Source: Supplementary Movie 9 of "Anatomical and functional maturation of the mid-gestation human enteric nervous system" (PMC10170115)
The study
The authors examine the structure of the enteric nervous system in donated, non-diseased second-trimester human fetal intestine (13-23 postconceptional weeks, PCW), and film the movements of freshly isolated small intestine in an organ bath, with and without the nerve blocker tetrodotoxin.

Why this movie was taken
It is the baseline recording, before tetrodotoxin was added, of a 21 PCW duodenum; a companion movie shows the 21 PCW duodenum with the drug. An approximately 25 mm segment, pinned at its mesenteric border, lies in circulating, gassed Krebs solution at 37 °C. Single panel, proximal at left, distal at right. Monochrome camera view with no stain or fluorescent marker: the gut is the grey tube on a dark background. The recording lasts 10 min and plays at 20x speed. The camera took 3.75 frames/s; many frames in the file are repeats. No clock or scale bar is printed.

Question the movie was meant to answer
Does the untreated duodenum change diameter at this age, and if so where, how often, and does any change travel along the tube, in which direction?

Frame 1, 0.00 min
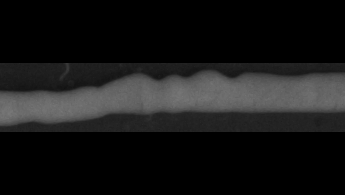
This is the wall of a living human fetal duodenum at 21 PCW, in warm, gassed Krebs solution that keeps its muscle and nerves working. Circular smooth muscle narrows the tube when it shortens, and longitudinal muscle shortens it lengthwise. In mature intestine, interstitial cells of Cajal (ICC) pace the electrically coupled muscle with slow waves, while enteric neurons between and beneath the muscle layers shape this activity, exciting the muscle on the oral side of a stimulus and relaxing it on the anal side. How far these controls work together at mid-gestation is the open question. This untreated recording gives the baseline for tetrodotoxin, which blocks the sodium channels that carry most neuronal action potentials; contractions that survive it would be largely muscle- or ICC-driven.

At the start the wall is not uniform. Mid-segment, narrow indentations separate rounded bulges, and the gut there is roughly a fifth thinner than in the neighbouring bulges, which suggests local rings of circular muscle tone. The opposite border is much straighter, probably because it is the pinned mesenteric side. The distal part is wide and smooth, the proximal part somewhat narrower. One frame cannot separate active contraction from resting shape, or show whether any constriction travels.

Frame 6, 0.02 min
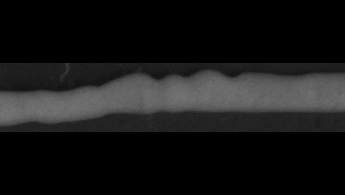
Over about a second the duodenum holds its shape. The mid-segment constrictions stay in place at nearly the same depth, the wide distal part keeps its diameter, and the pinned border remains straight. The one hint of movement is just proximal to the first large bulge, where a shallow notch on the free border looks slightly smoother, as if the circular muscle there were relaxing or the neighbouring wall were pulling on it. The change is too small and brief to call a contraction or relaxation.

This stillness says little about rhythm. Intestinal smooth muscle usually takes seconds to shorten and relax, and slow waves in the adult human duodenum come roughly every five seconds, so a one-second interval could fall within a single phase. The persistent indentations fit either sustained local tone or passive shape, and nothing yet travels in either direction.

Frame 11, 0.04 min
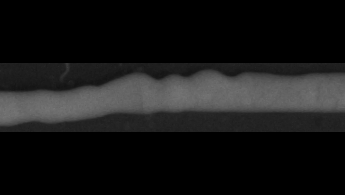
The circular muscle is still nearly quiet, but two sites have begun to ease. The slight smoothing proximal to the first large bulge continues, and the gut there is now about 2% wider than at the start, so a ring of muscle is probably relaxing a little. The constriction just distal to the tallest bulge also widens by about 2%. Both changes are only just above what the outline can resolve, while the other mid-segment constrictions and the distal diameter hold steady.

The proximal and mid-segment gut also leans slightly toward its free border, with both borders moving together by up to about 3% of the diameter. That is displacement, so movement of one border alone should not be read as contraction.

Little more than two seconds have passed, less than one adult duodenal slow-wave cycle. Small easing at two separate sites could be the relaxed phase of a muscle rhythm, but two seconds cannot show one. Nothing yet supports a travelling contraction, and the outline cannot tell whether enteric neurons are silent or holding the muscle relaxed.

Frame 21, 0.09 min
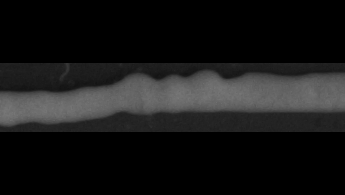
The circular muscle is now contracting, and this is the first clear activity in the recording. Just proximal to the first large bulge, the wall narrows by roughly a tenth over about three seconds. The free border sinks while a notch forms opposite it, so a ring of muscle is probably shortening rather than one side being pulled. The narrowing advances distally into the bulge's flank, making it steeper, while the wall just proximal to it keeps widening slightly. The easing seen there at 0.04 min was therefore the relaxation of an older, more proximal constriction, and the new ring has tightened distal to it.

The constriction just distal to the tallest bulge also tightens, by about 6%, and its narrowest point moves proximally by roughly a sixth of the gut diameter. The two rings lie about three diameters apart yet reach full narrowing within about a second of each other, which is too close in time for the slow advance seen at the first ring to have linked them. A shared pacemaker signal or common neural input could time both; so could chance, after one event. The wide distal part stays quiet. ICC-paced muscle or enteric excitation could drive either ring, and the outline alone cannot separate them.

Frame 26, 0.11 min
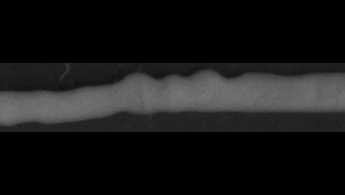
The narrowed ring of circular muscle proximal to the first large bulge holds its contraction over this second, and its distal edge creeps slightly farther into the bulge's flank. Meanwhile most of the gut, from the proximal end to well past the mid-segment, moves slightly toward the free side with little change in diameter. This is displacement of much of the tube, not a local pull at the ring. The same stretch leaned toward the free side at 0.04 min and back toward the mesentery before 0.09 min, so it may be rocking, perhaps because longitudinal muscle shortens against the pinned mesentery; flow of the bath is another possibility.

The notch opposite the bulge persists, which fits local shortening. The constriction distal to the tallest bulge has passed its peak: it has begun to relax, widening by about 5% on its proximal side. The distal duodenum stays wide. Two rings that tightened nearly together are thus releasing at different speeds, so local muscle properties or local input shape each contraction even if its timing is shared. One second cannot tell us whether nerves or ICC drive them.

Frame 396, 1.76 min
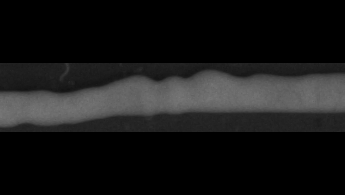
Circular muscle distal to the tallest bulge has been beating for more than a minute and a half. Its ring tightens strongly about every 13 s (4-5 times per minute), often with a weaker contraction halfway between, and the active site creeps distally by about half a gut diameter. Over the last six seconds or so it deepens and eases once more, so this constriction is active muscle rather than fixed shape. In contrast, the ring just proximal to the first large bulge carried its first contraction distally into the bulge's flank by roughly half a diameter, relaxed by about 0.2 min, and has not contracted strongly since. The gut there is about a tenth wider and its mesenteric notch has smoothed out.

A third site near the proximal end wakes from about 0.9 min. As it starts to contract, the long-narrow wall just distal to it widens by about a tenth. It then contracts at nearly the same interval as the distal ring, most recently about a second after it. Sites more than five diameters apart therefore seem to share a rhythm, although no contraction is seen passing between them. Slow waves spreading through ICC and muscle could set such a beat and reach threshold at only a few sites; repeated neural drive is also possible.

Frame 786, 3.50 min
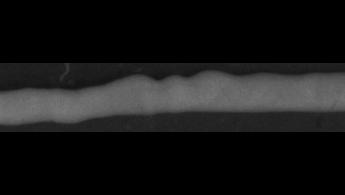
Circular muscle near the proximal end is now the most active part of the duodenum, while the ring distal to the tallest bulge has stopped: its last beats fade by about 2.4 min and that constriction has largely flattened. The proximal ring contracts about every 13 s, and its site steps distally from beat to beat, by more than half a gut diameter since 1.76 min. This slow migration differs from travel within a contraction, and suggests that excitability or stretch recruits successively more distal muscle.

In the latest contraction a ring notches both borders while the wall just distal widens by about 6%, probably because displaced contents stretch relaxed muscle. Over about three seconds the narrowest point then moves distally by roughly a third of a diameter, with the gut there narrowing by more than a tenth, before the ring relaxes. By now the free border has nearly smoothed and a broad mesenteric notch remains.

This is clear short-range distal movement, though successive firing of neighbouring rings would look the same. It dies out before the mid-segment, where the two remaining constrictions keep their depth, and the wide distal part stays quiet. Excitation probably falls below contraction threshold farther on. Distal direction alone does not prove neural peristalsis, because slow waves can also spread that way.

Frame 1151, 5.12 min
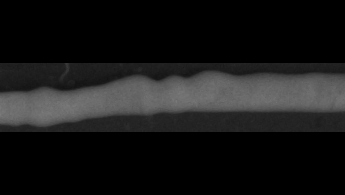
Circular muscle near the proximal end keeps its 13-s beat but has changed which ring responds. The site that had been migrating distally contracts strongly three more times, at about 3.63, 3.84 and 4.05 min, weakens, and falls silent by about 4.4 min. The wall just proximal to it then widens steadily into a bulge, while from about 4.8 min a new ring farther proximal takes over at nearly the same interval. The beat outlasting the change of site suggests a pacemaker rhythm that continues while different muscle rings become responsive; changing enteric drive could do the same.

The new ring notches both borders, and the wall just distal to it is about a fifth wider than at 3.50 min. When the ring is tightest, some seven seconds before the current frame, the bulge swells by a further tenth and shrinks again as the ring eases. The bulge thus behaves as relaxed muscle inflated by contents pushed from the contracting ring. The ring eases mostly within two to three seconds, almost in place, without clear distal travel.

The two mid-segment constrictions persist nearly unchanged, suggesting sustained tone or fixed shape, and the distal part stays wide.

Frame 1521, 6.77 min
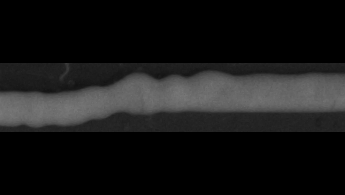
Circular muscle of the proximal bulge has abruptly regained its tone. The bulge collapses in two contractions, near 5.87 and 6.06 min, each narrowing it by more than a tenth within a few seconds, and it is now about 17% narrower than at 5.12 min. The same wall then contracts about every 13 s, so it has changed from a passive, stretched pouch into an active ring.

From 6.29 min the ring just proximal to the first large bulge, relaxed since about 0.2 min, contracts again. In three successive beats it narrows together with the proximal ring, within about a second, so chance alignment is unlikely. The latest beat tightens over about four seconds and mostly eases in three; the wall between the rings rounds out slightly, probably stretched by displaced contents. The first two bulge-side beats stay in place, but in the latest the narrowest point moves distally by about a third of a diameter, so near-simultaneous start does not exclude short travel.

Two rings contracting together resemble segmentation more than a peristaltic wave passing from one to the other. Spread-out slow waves from ICC could time both, as could common neural input. The two mid-segment constrictions and wide distal part barely change, so the contractions remain confined to the proximal half.

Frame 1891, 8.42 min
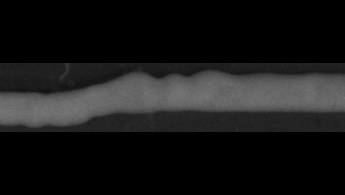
Circular muscle just proximal to the first large bulge has kept a steady beat since 6.77 min, contracting about every 13 s. Many of these contractions travel: the narrowing begins at the proximal edge of the ring and reaches the bulge's flank within a few seconds, about a third to half a gut diameter farther distally, where it stops. The clearest run is near 6.9-7.6 min. The repeated direction makes a short distal spread of excitation likely, by slow waves or by local nerve circuits, but the first large bulge consistently ends it.

The more proximal ring weakens at first, then also contracts strongly, and in its later beats often leads the bulge-side ring by one or two seconds. Its active site shifts proximally by almost a diameter, the reverse of its drift before 4 min, so site and direction of drift are not fixed even though the beat is.

Now both sites have relaxed from the last beat and the next is starting. The proximal ring has narrowed by about 6%. Between the two sites a mesenteric notch forms while the free border opposite moves outward by nearly the same amount, so that part is displacement or bending, perhaps from uneven longitudinal shortening. The two mid-segment constrictions keep their places and depth, and the distal part stays wide.

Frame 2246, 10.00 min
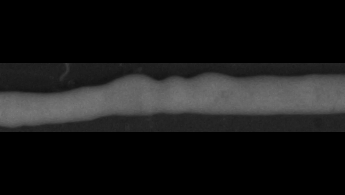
The ring of circular muscle just proximal to the first large bulge has beaten to the end of the recording. Until about 9.5 min it contracts every 13 s, sometimes still moving a short way distally. Its active site then lies somewhat farther proximally, and weaker contractions appear between the main ones, so this edge of the ring now responds about every 6 s. If one underlying pacemaker rhythm of about 6 s is present, the muscle may have gone from following every second cycle to following nearly every cycle. The latest contraction tightens over roughly three seconds, denting both borders, and eases over the next three or four.

The more proximal ring contracts with it at first but fades after about 9.5 min, and only faint ripples remain there on the mesenteric border. When both contract they keep nearly the same beat, so the loss looks like failure of the proximal muscle to reach threshold rather than two independent rhythms; a change in local neural input could also silence it.

The mesenteric notch seen at 8.42 min has smoothed out. The mid-segment and distal gut have shifted toward the mesentery by about a twentieth of a diameter with little change in width, so this is displacement. No contraction crosses the first large bulge, and the two mid-segment constrictions and wide distal part keep their shape.

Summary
This unstained 21 PCW duodenum moves by a few rings of circular muscle that share a steady beat, each contracting about every 13 s (4-5 per minute). What changes over minutes is which ring responds. A ring just proximal to the first large bulge contracts at 0.09 min, falls silent by 0.2 min, and resumes from 6.29 min to the end. A ring distal to the tallest bulge beats until about 2.4 min, its site creeping distally, and then flattens. Proximal rings start at about 0.9 min; their site drifts distally until about 4 min, jumps proximally, and later drifts proximally again. Between about 4 and 5.8 min part of the proximal wall relaxes into a bulge that swells whenever the neighbouring ring closes, then collapses in two contractions near 5.87 and 6.06 min. Two mid-segment constrictions and the wide distal part barely change. The whole tube also rocks sideways about every 6.3 s, and this displacement accounts for much of the fine rippling of the proximal free border.

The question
Yes, the untreated duodenum changes diameter, in the proximal half and, early on, just distal to the tallest bulge. Rings narrow the gut by about 5-20% at 4-5 per minute, sometimes with weaker beats between, roughly half the frequency of the sideways rocking (9-10 per minute). Travel is short but mostly distal where it occurs: several contractions, at 0.09, near 3.4 and repeatedly from 6.7 min, advance by about a third to half a gut diameter and stop. Others stay in place. No diameter change was found to sweep the segment. Distant rings often contract within seconds of each other, so timing extends farther than visible contraction. Nerve dependence cannot be settled here, but in the companion recording of the same preparation with tetrodotoxin rhythmic contractions persist at about 4 per minute and at first involve much more of the length. The beat therefore does not need tetrodotoxin-sensitive nerve firing. Nerves may limit its spread, although one pair of recordings cannot exclude an effect of time or handling.

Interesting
First, rings contract at about half the rocking frequency, and the same two-to-one ratio appears at a slightly lower rate with tetrodotoxin. Perhaps slow waves drive longitudinal muscle on every cycle while circular muscle reaches threshold on every second one; near the end one ring responds about every cycle. I am confident of the rates, less so of the cause, because the rocking is displacement and bath flow could contribute. Electrical recording together with separate length and diameter measurements would test it.

Second, responsive sites switch on, drift and fall silent while the beat continues. In adult mouse intestine, nitrergic nerves group muscle-driven contractions into clusters, and tetrodotoxin abolishes the grouping but not the contractions (PMC7817771); near-term fetal mouse duodenum also loses a nerve-dependent alternation of fast and slow contractions in tetrodotoxin (PMC11363105). Local inhibitory nerves could similarly silence parts of this duodenum. Confidence is moderate. Nitric oxide synthase blockade, repeated in several specimens with untreated time controls, would test it.

Third, the two mid-segment constrictions look fixed here, but with tetrodotoxin this region contracts strongly, with rings at about the same places. They are probably sites of tonic muscle rather than purely passive folds, though the match in position is approximate. Calcium-channel blockade would show whether they relax, and histology of marked sites could compare muscle thickness and ICC density.

